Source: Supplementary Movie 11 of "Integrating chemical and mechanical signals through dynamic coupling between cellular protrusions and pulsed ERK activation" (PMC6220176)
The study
The authors image single cultured cells carrying live reporters to study how the activity of the kinase ERK relates in space and time to Ras and PI3K signalling and to movements of the cell edge, and they perturb parts of this network with drugs and other tools.

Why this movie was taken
It is one of the drug perturbations. One human ovarian cancer cell (SKOV3 line) is filmed before and after adding 1 µM PD325901, an inhibitor of MEK, the kinase that activates ERK; the label "+MEKi" marks the drug period. Both panels show the same cell in greyscale. Left: ERKKTR-RFP, epifluorescence, a reporter that moves out of the nucleus when ERK is active and into it when ERK is inactive. Right: PH-AKT-GFP, TIRF (only the cell surface close to the coverslip), which binds the PI3K product PIP3 at the membrane. One frame every 180 s; printed clock (h:min:s) from 00:00:00 to 04:03:00. Scale bar 10 µm.

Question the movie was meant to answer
What happens to the ERK reporter, and to the cell's edge and PH-AKT signal, when MEK is inhibited?

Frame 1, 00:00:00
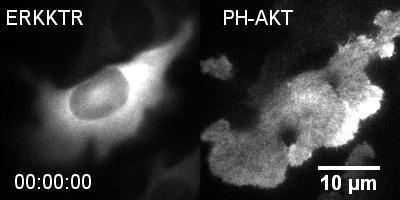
This SKOV3 cell carries two linked signalling systems. Ras drives Raf, MEK and then ERK. Active ERK phosphorylates the KTR reporter, which favours its export from the nucleus, so the nuclear-to-cytoplasmic balance reads kinase activity with a delay of minutes. Ras can also feed PI3K, which makes PIP3 at the plasma membrane. PIP3 recruits PH-AKT and, in many migrating cells, promotes Rac-driven actin assembly and protrusion, which can in turn reinforce Ras and PI3K. Blocking MEK will test whether the edge and its PIP3 patches depend on ERK output, perhaps through feedback onto Ras.

Before the drug, ERK is substantially active: the oval nucleus holds less KTR than the cytoplasm around it. The brighter nuclear centre is probably partly out-of-focus cytoplasm, so the nucleus is not necessarily as full as it looks. PI3K signalling is polarised into patches. PH-AKT is strongest along a broad lobe on one flank, with a smaller spot near the end of the narrow extension, while the wide lobe at the opposite end is well spread but much dimmer. Membrane contact alone therefore does not explain the patches, which probably mark active protrusions, though one frame cannot show whether those edges are advancing.

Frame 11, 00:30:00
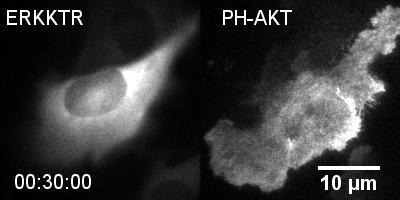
This is still drug-free baseline. ERK stays active, with KTR remaining lower in the nucleus than in the surrounding cytoplasm, while PI3K signalling and the edge rearrange locally. The flank patch of PH-AKT splits in fate. The part nearer the narrow extension dims as that edge pulls back to a point, leaving thin fibres that look like retraction fibres. The part on the neighbouring rounded lobe stays bright, and its signal spreads inward along the cleft between this lobe and the base of the extension as the cleft closes. There, the lobe is probably pushing into the gap with PIP3 at its margin, although overlapping membranes could also raise the TIRF signal. A second opening, about 2 µm across between the flank lobe and the wide lobe, also largely fills by 00:30, again with PH-AKT bright at its margin.

PIP3 also fades at the tip of the extension. On the opposite flank, an isolated contact shrinks, fragments and nearly vanishes by about 00:20 while the faint process in the KTR view disappears, suggesting that this process detached and withdrew. Protrusion and retraction therefore turn over within tens of minutes without an obvious shift in whole-cell ERK activity, a baseline for judging MEK inhibition.

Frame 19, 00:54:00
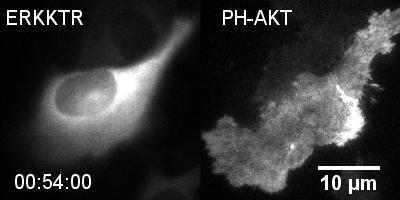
PI3K signalling is consolidating on one lobe while ERK stays active; the drug has not yet been added. The front of the flank lobe first slips back by about 0.5 µm until 00:42, then regains it by 00:54. Its rim of PH-AKT brightens between 00:36 and 00:42, as the retreat slows, and the bright band then widens from about 2 to 3 µm while the edge moves out again. PIP3 build-up therefore accompanies a switch from retraction to protrusion, even though the edge ends the half hour where it began. Local positive feedback among Ras, PI3K and actin could sustain such a patch, although closer or folded membrane would also brighten it in TIRF.

The neighbouring point thins first, then withdraws by about 2 µm, leaving separate streaks of membrane on the coverslip. This supports the earlier reading of retraction fibres. The margin between the flank lobe and the wide lobe also draws in, so protrusive activity appears to be narrowing to one site.

The nucleus shifts 1–2 µm away from the extension, perhaps as tension redistributes, but remains KTR-poor relative to the cytoplasm. Substantial local PIP3 change thus occurs without a clear cell-wide ERK change.

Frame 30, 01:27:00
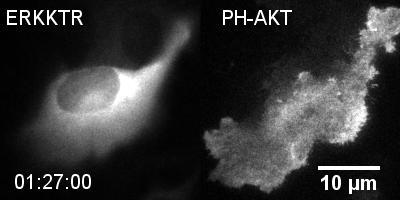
PI3K signalling on the flank lobe draws back towards its outer rim before any drug, while ERK stays active, with KTR still lower in the nucleus than around it. The band of dense PH-AKT narrows from about 3 to 2 µm over the first 18 minutes, widens again between 01:15 and 01:21, then narrows once more; its lower stretch also dims. Yet the rim at the lobe's front stays about as bright as before, and that edge creeps out by about 0.3 µm, so PIP3 at the very margin may matter more for holding or advancing it than the total in the patch. Fluctuating PI3K activity, or PIP3 removal by phosphatases such as PTEN, could explain the narrowing. Later fading under MEK inhibition will therefore need care.

The line of PH-AKT along the cleft at the extension's base breaks up by about 01:12 without the gap reopening, consistent with a temporary membrane fold or seam. A second line persists between the flank lobe and the wide lobe, where the earlier opening closed.

The extension narrows into a neck behind a broader end pad, its far margin withdrawing and leaving faint curved fibres. Small PIP3-bearing ruffles appear along that side of the cell body, so protrusive signalling is probably becoming more dispersed.

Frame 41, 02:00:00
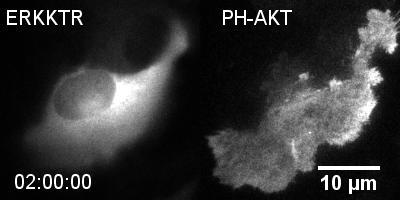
PI3K signalling on the flank lobe now accompanies real forward growth, still before the drug. The PH-AKT crescent holds along the lobe's outer rim and shifts toward the base of the extension. That stretch of edge advances by 1.5–2 µm, mostly after 01:39, while the lower rim barely moves. In this phase PIP3 and protrusion coincide in place, as expected if PIP3 promotes actin assembly there, but order and cause are not resolved.

Beside it, the neck of the extension thins sharply, from about 5 to 3.5 µm and mostly between 01:45 and 01:54, leaving fine fibres, while PIP3-rich ruffles strengthen at its base. A projection on the wide lobe also withdraws. The PH-AKT line between the flank lobe and the wide lobe remains. It is a different seam from the one at the extension's base, which has not returned. Its persistence long after the opening closed, with brighter membrane on one side than the other, suggests a lasting boundary between two lobes, perhaps overlapping or folded.

The nucleus drifts about 1 µm toward the wide lobe but stays KTR-poor: ERK remains active while the edge remodels.

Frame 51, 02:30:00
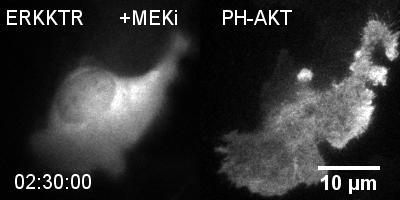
MEK inhibition shuts down ERK output within this interval, but PI3K signalling does not collapse with it. The drug label first appears at 02:15. KTR is still largely excluded from the nucleus then, fills it visibly by 02:21 and nearly matches much of the surrounding cytoplasm by 02:30, as the cytoplasm dims slightly. A dim neighbouring cell responds in step: its nucleus, KTR-poor until then, equals its cytoplasm by about 02:21 and slightly exceeds it by 02:30, so the reporter response is not peculiar to one cell. With MEK blocked, phosphatases probably dephosphorylate ERK and then the reporter, letting nuclear import win over export; the lag includes that transport.

PIP3 persists on the flank lobe's rim, in the ruffle at the extension's base and in an isolated patch near the nucleus. That patch had already enlarged by 02:09, so the drug did not start it. The flank rim stops advancing. The margin of the wide-lobe side pushes 1.5–2 µm out beside the cleft, but more than half of that comes before the label. The wide lobe's far margin and the extension's tip withdraw by 1–2 µm, becoming spiky, probably with retraction fibres, so retraction outweighs protrusion just after the drug. Similar turnover occurred at baseline, so a drug effect on the edge is not yet clear; sustaining these patches evidently does not require high ERK activity over these minutes.

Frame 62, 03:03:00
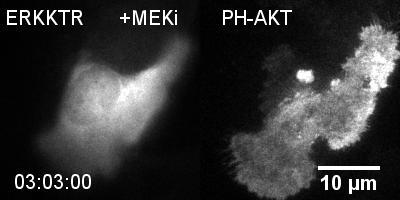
With ERK output still suppressed, the cell rebuilds its thinned extension into a broad, PIP3-rich protrusion. KTR stays in the nucleus, whose boundary becomes harder to distinguish from the surrounding cytoplasm, so there is no sign of ERK recovery. The ruffle at the extension's base enlarges and reconnects with the flank lobe by about 02:48, enclosing a small gap that later shrinks. The larger opening beside the end pad closes mostly between 02:57 and 03:03, as PH-AKT spreads through the widened extension. Spreading actin-driven membrane probably fills these gaps, and PI3K evidently can support new growth without high ERK activity. A thin line of PH-AKT also appears along the concave margin beside the nucleus from about 02:50, before that edge moves.

The flank rim keeps its PH-AKT with little advance. The dim wide lobe withdraws by about 2 µm at its far margin, leaving fine projections, and gives back its earlier gain beside the cleft. The nucleus moves about 1 µm toward the extension, so the cell may be repolarising that way. A faint, PH-AKT-poor contact also expands beyond the nucleus. It follows the outline of this cell's KTR-labelled body, which does not move outward there, so the body's raised margin may be settling onto the coverslip rather than being pushed forward by PIP3-driven growth.

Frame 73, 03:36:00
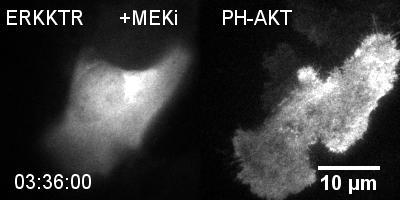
With ERK output still low, PI3K signalling opens a new protrusive front along the concave margin between the nucleus and the extension. KTR still fills the nucleus, with no sign of pathway recovery; the brighter cytoplasm beside it is probably just thicker cell body in this epifluorescence view. The thin PH-AKT line along this margin brightens between 03:03 and 03:15 while the edge is almost still. It then builds into a broad band by 03:24 as the edge starts to move, and by 03:36 the edge has gained about 3 µm, reaching the small ruffle and the isolated patch but leaving a notch between them. Here PIP3 enrichment leads the advance by some minutes, as expected if PI3K promotes actin-driven spreading, though timing alone does not prove it.

The extension closes its last gap by 03:09 and smooths into the body, while its tip withdraws by about 1 µm, leaving fine fibres. The front of the flank lobe keeps its PIP3 and barely advances, and the wide lobe stays dim. The nucleus moves almost another micrometre toward the extension.

A second faint contact brightens outside this cell's KTR-labelled body, over the dim neighbour whose nucleus filled when MEK was blocked, so it probably belongs to that neighbour.

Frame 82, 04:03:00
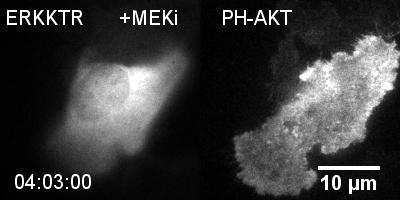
With ERK output still low nearly two hours into MEK inhibition, the cell keeps extending its PIP3-rich front between the nucleus and the extension. The notch left beside the small bright ruffle fills by 03:45. Scalloped lobes then push outward nearer the extension, mostly by 03:51 and more slowly until about 04:00, carrying this margin forward by 2–2.5 µm and straightening this side of the KTR-labelled body. Ruffling membrane, probably built by Rac-driven actin, could produce this stepwise advance. With the nucleus now about 2.5 µm nearer the extension than when the drug went in, and the wide lobe's far margin drawn in by about 3 µm, the whole cell has shifted that way.

PI3K signalling also shifts in balance. PH-AKT fades along the lower flank rim while staying strong at the ruffle, so general bleaching is unlikely to explain it. The sites may compete for shared signalling components, but similar dimming occurred before the drug.

KTR still fills the nucleus; its sharper outline probably reflects focus or cell shape rather than ERK recovery. In this cell, PIP3 patches and protrusion outlast the loss of ERK output, although subtler effects remain possible.

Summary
In this SKOV3 cell, Ras–Raf–MEK signalling keeps ERK active, so KTR is depleted from the nucleus, while PI3K makes PIP3 that recruits PH-AKT to patches of the surface near the coverslip. From 00:00 to 02:12 KTR stays nucleus-poor while PIP3 patches and edges turn over locally. The flank lobe slips back and re-advances by about 0.5 µm as its crescent brightens (00:30 to 00:54), the crescent narrows to a rim by 01:27, then the lobe grows 1.5–2 µm by 02:00 as the extension thins to a neck. The MEK inhibitor label appears at 02:15. KTR visibly enters the nucleus by 02:21 and stays there to 04:03, as expected once phosphatases reverse ERK signalling; a dim neighbour's nucleus fills in step. PIP3 persists. The neck rebuilds into a broad PIP3-rich protrusion by 03:03, and PH-AKT lines the concave margin between nucleus and extension before that edge advances about 5 µm (03:15 to 04:03), while the wide lobe's far margin withdraws and the nucleus shifts about 2.5 µm toward the extension. PIP3 probably promotes actin-driven spreading there, but actin was not imaged.

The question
The movie clearly answers the reporter part: MEK inhibition sends KTR into the nucleus within about 6 minutes of the label (02:15, 02:21), with near-equal nuclear and cytoplasmic signal by 02:30 and no recovery by 04:03, in this cell and, as far as it can be followed, in a neighbour. For the edge and PH-AKT, patches and protrusion continue, in the rebuilt extension (02:30 to 03:03) and the concave margin (03:15 to 04:03), and the contact area gained every 15 minutes stays roughly 10–20 µm² before and after the drug. High ERK activity is therefore not required for either over nearly two hours. In the study's companion movie of PI3K inhibition, PH-AKT fades by the first labelled frame and KTR then enters the nucleus, so PI3K acts upstream of ERK output there while ERK is dispensable for PIP3 here; later work from this field describes a Ras, PI3K, cytoskeleton and FAK loop that drives ERK pulses (PMC11988430). A partial effect on speed is unresolved, because this is one edge without a vehicle control, and in Cos7 cells MEK inhibition roughly halves protrusion and retraction velocities (PMC6635457).

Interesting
First, the cell repairs its thinning neck, opens a broad PIP3-rich front and shifts toward it after MEK inhibition. Losing ERK's negative feedback onto receptors might enhance PI3K signalling, but in HER2-positive SkBr3 breast cancer cells AKT phosphorylation rose only after four hours of MEK inhibitor (PMC5579385), and growth here begins within the first hour. SKOV3 also carries mutant PIK3CA (PMC4914348), which could keep PIP3 high without such feedback, and spontaneous repolarisation is equally plausible. Confidence is high in the growth, low in the cause. Imaging a Ras reporter with PH-AKT in many drug- and vehicle-treated cells would test it.

Second, PIP3 and edge advance are coupled at some sites and not others: PH-AKT brightens along the concave margin (03:03 to 03:15) before it advances, yet the front of the flank lobe keeps a bright rim from 02:15 to 04:03 while moving less than 0.5 µm. Adhesion or membrane tension may gate PIP3's effect. Confidence is moderate; image actin and adhesions, and generate PIP3 locally with optogenetic PI3K.

Third, two PH-AKT lines mark where openings in the footprint closed. The one between the flank lobe and the extension's base is bright from about 00:30 and breaks up by 01:12; the one between the flank and wide lobes lasts past 02:00. They could be PIP3-rich contacts between lobes or simply folded membrane. Confidence is low; a membrane-marker ratio and a PIP3-binding-dead PH domain would distinguish them.

